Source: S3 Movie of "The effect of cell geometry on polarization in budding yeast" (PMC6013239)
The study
The authors simulate models of Cdc42 polarization in cell shapes that occur as budding yeast (Saccharomyces cerevisiae) grow a mating projection, and compare the simulations with live cells of different shapes.

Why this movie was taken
It is one of three example movies, of a spherical cell, a cell with a short projection and, here, a cell with a long projection. The strain is MATa bar1Δ cla4Δ; some cells lacking Cla4 form unusually long projections. Ste20 is tagged with GFP as a reporter for active Cdc42. Projection-bearing cells were exposed to the mating pheromone α-factor (1 µM) for 90 min, then given latrunculin A (LAT-A, 50 µM) to depolymerize actin cables. Left panel: DIC; right panel: GFP fluorescence (grey, brighter means more Ste20-GFP). 60x objective on an inverted microscope, one frame every 2 min for 30 min; the printed clock runs from 00:00 (right after LAT-A) to 00:30. The scale bar is probably 2 µm, as in the matching figure.

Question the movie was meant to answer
Where is the Ste20-GFP signal in a cell of this shape after LAT-A, and does its position change or not over 30 min?

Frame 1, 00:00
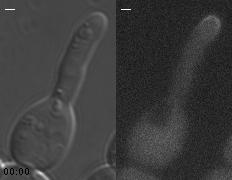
This yeast cell has answered α-factor by building a mating projection that is longer than its own body, an extreme shape available because the strain lacks Cla4. In yeast generally, pheromone receptors signal through Gβγ and Far1 to Cdc24, which loads Cdc42 with GTP at one patch of membrane. Bem1-linked positive feedback recruits more Cdc24 there, while inactive Cdc42 returns to the cytosol, so one site tends to win. Active Cdc42 binds Ste20, so membrane Ste20-GFP reports the polarity site. It also directs formins to assemble actin cables, which bring secretory vesicles for tip growth. Without Bar1, the cell cannot degrade the α-factor, so the stimulus persists.

LAT-A has just been added to remove those cables. The test is whether signaling and cell shape alone can keep Cdc42 at a narrow, distant tip, or whether the patch drifts, perhaps toward the neck or body.

At this starting point the cell is still polarized at the tip: Ste20-GFP forms a thin, faint rim around the apex. The rest is diffuse in the shaft and body, probably a cytosolic pool, with no distinct membrane patch at the neck or around the body. A single frame cannot show how stable this is.

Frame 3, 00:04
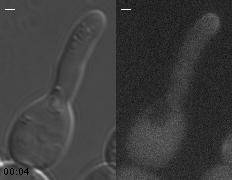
The cell is probably losing active Cdc42 from the projection tip, without yet building a patch anywhere else. Ste20-GFP still outlines the apex faintly at 00:02, but by 00:04 the rim is less distinct and the tip looks more evenly filled. The neck and body membranes show no new accumulation, so this looks like weakening in place rather than a patch travelling down the shaft.

In yeast generally, LAT-A sequesters actin monomers and disassembles filaments within minutes, stopping both vesicle delivery and actin-dependent endocytosis. Without that support, Bem1-linked feedback may be holding less Cdc42-GTP at the tip, so Ste20 would return to the cytosol. The body's diffuse signal stays about as bright, arguing against bleaching alone, but a slight focus change could also blur so thin a rim.

The projection shows no clear elongation, as expected if vesicle delivery has stopped, though four minutes is short for judging growth.

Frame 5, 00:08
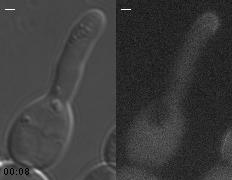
The cell keeps losing Ste20-GFP from its tip without setting up a new polarity site. The tip is faintest at 00:06, with about a fifth less total signal than at 00:00 and no separate rim, and it regains only a little by 00:08, with a trace of an edge along one flank. Because the total falls and not just the sharpness, defocus alone is unlikely to explain it, so active Cdc42 at the tip has probably dipped as actin support was removed.

Shaft, neck and body membranes gain no distinct patch. Fading in place therefore fits better so far than sliding toward the neck, since a travelling patch should brighten the shaft membrane. The body has dimmed by only about a tenth, so bleaching may account for part of the loss at the tip but probably not all of it. The dark area just below the neck is probably a vacuole excluding cytosolic Ste20.

Granules near the tip still rearrange, so the cytoplasm there remains mobile, probably by thermal motion, while the projection does not measurably lengthen.

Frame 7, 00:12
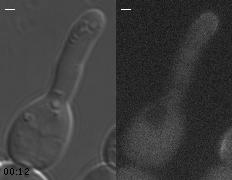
The projection cell still has no replacement polarity site 12 minutes into LAT-A. Ste20-GFP remains a weak, nearly even fill at the tip, about a tenth below its starting level, with at most a faint edge around the apex, and neither the shaft nor the neck membrane gains a patch. Any active Cdc42 left at the tip is close to the detection limit, so "weakly held" and "mostly lost" both remain open.

The partly visible neighbour is a useful comparison: its membrane shows no distinct Ste20-GFP line at 00:00 or 00:02, a trace by 00:08, and a clear bright stretch along one side by 00:12. More of that cell has also come into view, so its patch may be growing, better exposed, or both. Membrane Ste20 is at least detectable under the same drug and imaging, which makes a bright, in-focus patch on the long cell unlikely to be missed. In yeast generally, Cdc42 feedback can sustain polarity without actin cables; why this cell's signal is weaker is unclear, though its geometry may contribute.

Organelles near the tip and neck keep shifting, while the projection keeps its length, consistent with halted vesicle delivery.

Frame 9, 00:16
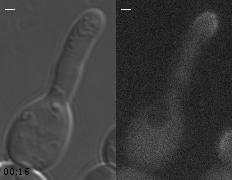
The cell is building Ste20-GFP up again at its original projection tip. The tip is brighter at 00:14, about back to its starting total, and by 00:16 it exceeds that by 10 to 20% and stands out from the shaft, with a brighter edge along the apex and one flank. Shaft, neck and body membranes still lack a patch, so the polarity site is at the same tip and was not replaced elsewhere. Whether a weak cluster survived there or dissolved and formed again cannot be told.

With actin cables presumably gone, Cdc42 feedback, with pheromone signaling still on, probably rebuilds Cdc42-GTP there by recruiting Cdc24 and Ste20 from the cytosol, which needs no vesicle delivery. In growing yeast Cla4 is a usual link in that feedback [PMC5536948]; this strain lacks it, so Ste20, the related kinase that Bem1 also binds [PMC3718343], may stand in. The neighbour's membrane Ste20 has blurred as this tip brightened, so focus may affect how sharp the rim looks. The rise in total tip signal while the body dims argues for real accumulation.

The projection has not lengthened, so polarity at the tip is not producing visible growth.

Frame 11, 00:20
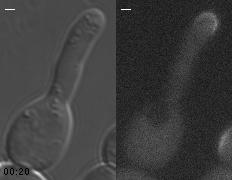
The cell now has more Ste20-GFP at its projection tip than when LAT-A was added. Ste20-GFP, already stronger along one flank of the apex at 00:18, forms a distinct rim by 00:20 with a dimmer interior, so this is membrane-bound Ste20 and not just cytosol filling the tip. Total tip signal is a third or more above 00:00 although the body has dimmed by about a fifth. The shaft, neck and body still show no patch.

The neighbour's membrane Ste20 was blurred at 00:16 and 00:18 and sharpens again at 00:20, so focus may explain part of the crisper rim. The tip enrichment grows across both conditions, however, which favours renewed accumulation of active Cdc42 over a focus artefact.

The rim is strongest on one side of the apex, perhaps because the Cdc42 cluster sits off-centre or has formed slightly to one side within the tip; tilt could look the same. Local feedback probably keeps capturing Cdc24 and Ste20 from the cytosol there, while the projection still does not lengthen.

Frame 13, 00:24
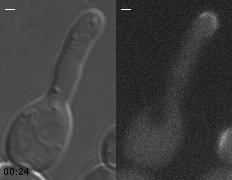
The cell keeps its polarity site at the projection tip through 24 minutes of LAT-A, but active Cdc42 may be shifting slightly within that cap. Ste20-GFP is strongest on one flank of the apex at 00:20 and still favours that side at 00:22. By 00:24 the flank has weakened and the rim is clearest over the very end. The neighbour's membrane Ste20 stays fairly sharp throughout, so a large focus change is unlikely, although a small tilt or noise in so faint a rim could mimic the shift.

In yeast generally, Cdc42 and its partners exchange between membrane and cytosol within seconds, so a cluster can rebalance locally without actin. Here that exchange probably recaptures Ste20 inside the cap, and any movement is far smaller than a retreat toward the neck. The shaft, neck and body membranes still gain no patch.

Granules near the tip have rearranged, so the cytoplasm remains mobile, while the projection has not lengthened.

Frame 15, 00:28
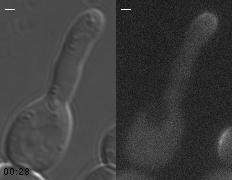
The cell still keeps its polarity site at the projection tip after 28 minutes in LAT-A, with no sign of relocation. Ste20-GFP lines the apex and one flank at 00:26. By 00:28 that rim is fainter and the whole tip looks more evenly filled, though still about twice as bright as the shaft. Because the balance returns to the flank at 00:26, as the far side of the apex fades, the small shift I suggested at 00:24 is better read as fluctuation within the cap, or noise.

The softer rim could mean that some Ste20 has left the membrane as local active Cdc42 dipped. The neighbour's membrane Ste20 also dims slightly and the tip granules change appearance, so a small focus change could contribute. Unlike the dip around 00:06 to 00:12, total tip signal here stays above its starting level, so I would not call this loss.

Shaft, neck and body membranes remain without a patch, and the projection has not lengthened. Polarity therefore seems to outlast growth here, probably through feedback that recaptures Cdc24 from the cytosol.

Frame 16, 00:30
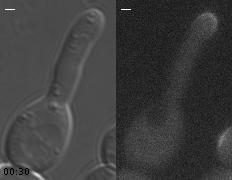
The cell ends the 30 minutes with its polarity site where it began, at the projection tip. Ste20-GFP again forms a rim over the apex and one flank at 00:30, supporting the view that the softer rim at 00:28 was a fluctuation or focus effect, not loss of active Cdc42. Total tip signal is about a quarter above its 00:00 level, while diffuse Ste20 in the body is about a quarter below it, perhaps from bleaching. Neither shaft, neck nor body membrane has gained a patch.

For this cell, then, the signal dips, recovers and stays at the tip: a long projection did not drive Cdc42 toward the neck or body within half an hour. Local capture of Cdc24 and Ste20 could explain this, but so could pheromone receptors or other landmarks retained at the tip, since endocytosis should also be blocked. Losing actin may even help, because vesicle delivery promotes wandering of the patch in mating yeast [PMC3718343]. The movie cannot separate these. The projection never measurably lengthened, consistent with LAT-A stopping vesicle delivery, though actin itself was not imaged.

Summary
In yeast generally, pheromone receptors act through Gβγ, Far1 and Cdc24 to activate Cdc42 at one membrane site. Bem1-linked feedback recruits more Cdc24, active Cdc42 binds Ste20, and formins build the actin cables that deliver vesicles for tip growth. LAT-A removes the actin part, leaving signaling and exchange between membrane and cytosol. Two cautions apply: this strain lacks Cla4, a usual link in the feedback [PMC5536948], and Ste20 also binds Gβ [PMC3718343], so tip Ste20 may not report Cdc42 alone.

At 00:00 this cell carries a thin Ste20-GFP rim at the tip of its long projection. Tip signal falls by about a fifth to a minimum at 00:06, and the rim is hard to separate from diffuse cytosolic signal until 00:12. The tip then builds up, passing its starting level by 00:16 and peaking a third or more above it at 00:20. It keeps a membrane rim at 00:24, softens at 00:28, and shows a rim again at 00:30. No patch appears on the shaft, neck or body. The projection does not measurably lengthen, consistent with halted vesicle delivery, although actin was not imaged. Cdc42 feedback, pheromone signaling or retained tip landmarks could each explain the return to the same site.

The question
Ste20-GFP is at the projection tip after LAT-A, and its position does not change over 30 min apart from possible small shifts within the cap. The movie answers this clearly for where the signal starts and ends: the tip rim is visible at 00:00, 00:16, 00:24 and 00:30, with no competing site on the shaft, neck or body. The study's short-projection cell shows what relocation looks like: its tip cap fades, a new patch appears at the far end of the body by about 00:18, and that patch brightens to 00:30. Nothing like that happens here. The movie answers only partly whether polarity was continuous, because the rim is near the detection limit from 00:04 to 00:12. This is one cell in one focal plane. It does not show why the patch stays, or whether other long projections behave alike.

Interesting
1. Tip Ste20 fades, then recovers past its starting level. Active Cdc42 may dip as actin is lost, then rebuild through feedback. The change is in total tip signal, and the rise continues while the neighbour blurs, so focus alone is unlikely; confidence is moderate. The study's spherical cell behaves similarly: its cap falls to about half by 00:18 and largely recovers by 00:30. Z-stacks with a Cdc42-GTP probe and membrane marker, against solvent controls, would test this.

2. Diffuse Ste20 in the body dims by about a quarter while the tip gains. Bleaching is the likeliest cause, because an adjoining cell dims by a similar fraction, and the body was already dimming while the tip was falling. The tip could still draw a little from the cytosolic pool. The dimming is well supported; its cause is less certain. Total-cell fluorescence with bleaching controls, plus FRAP at the tip, would separate these.

3. The neighbour's membrane Ste20 is indistinct at 00:00, visible by 00:12, blurred at 00:16 to 00:18, and brightest from 00:22 to 00:28. Its patch may strengthen without actin, as the tip does here. Confidence is low: the cell is cropped, drifts further into view, and changes focus. Whole-cell, three-dimensional imaging of many cells, comparing patch intensity with geometry, would test this.

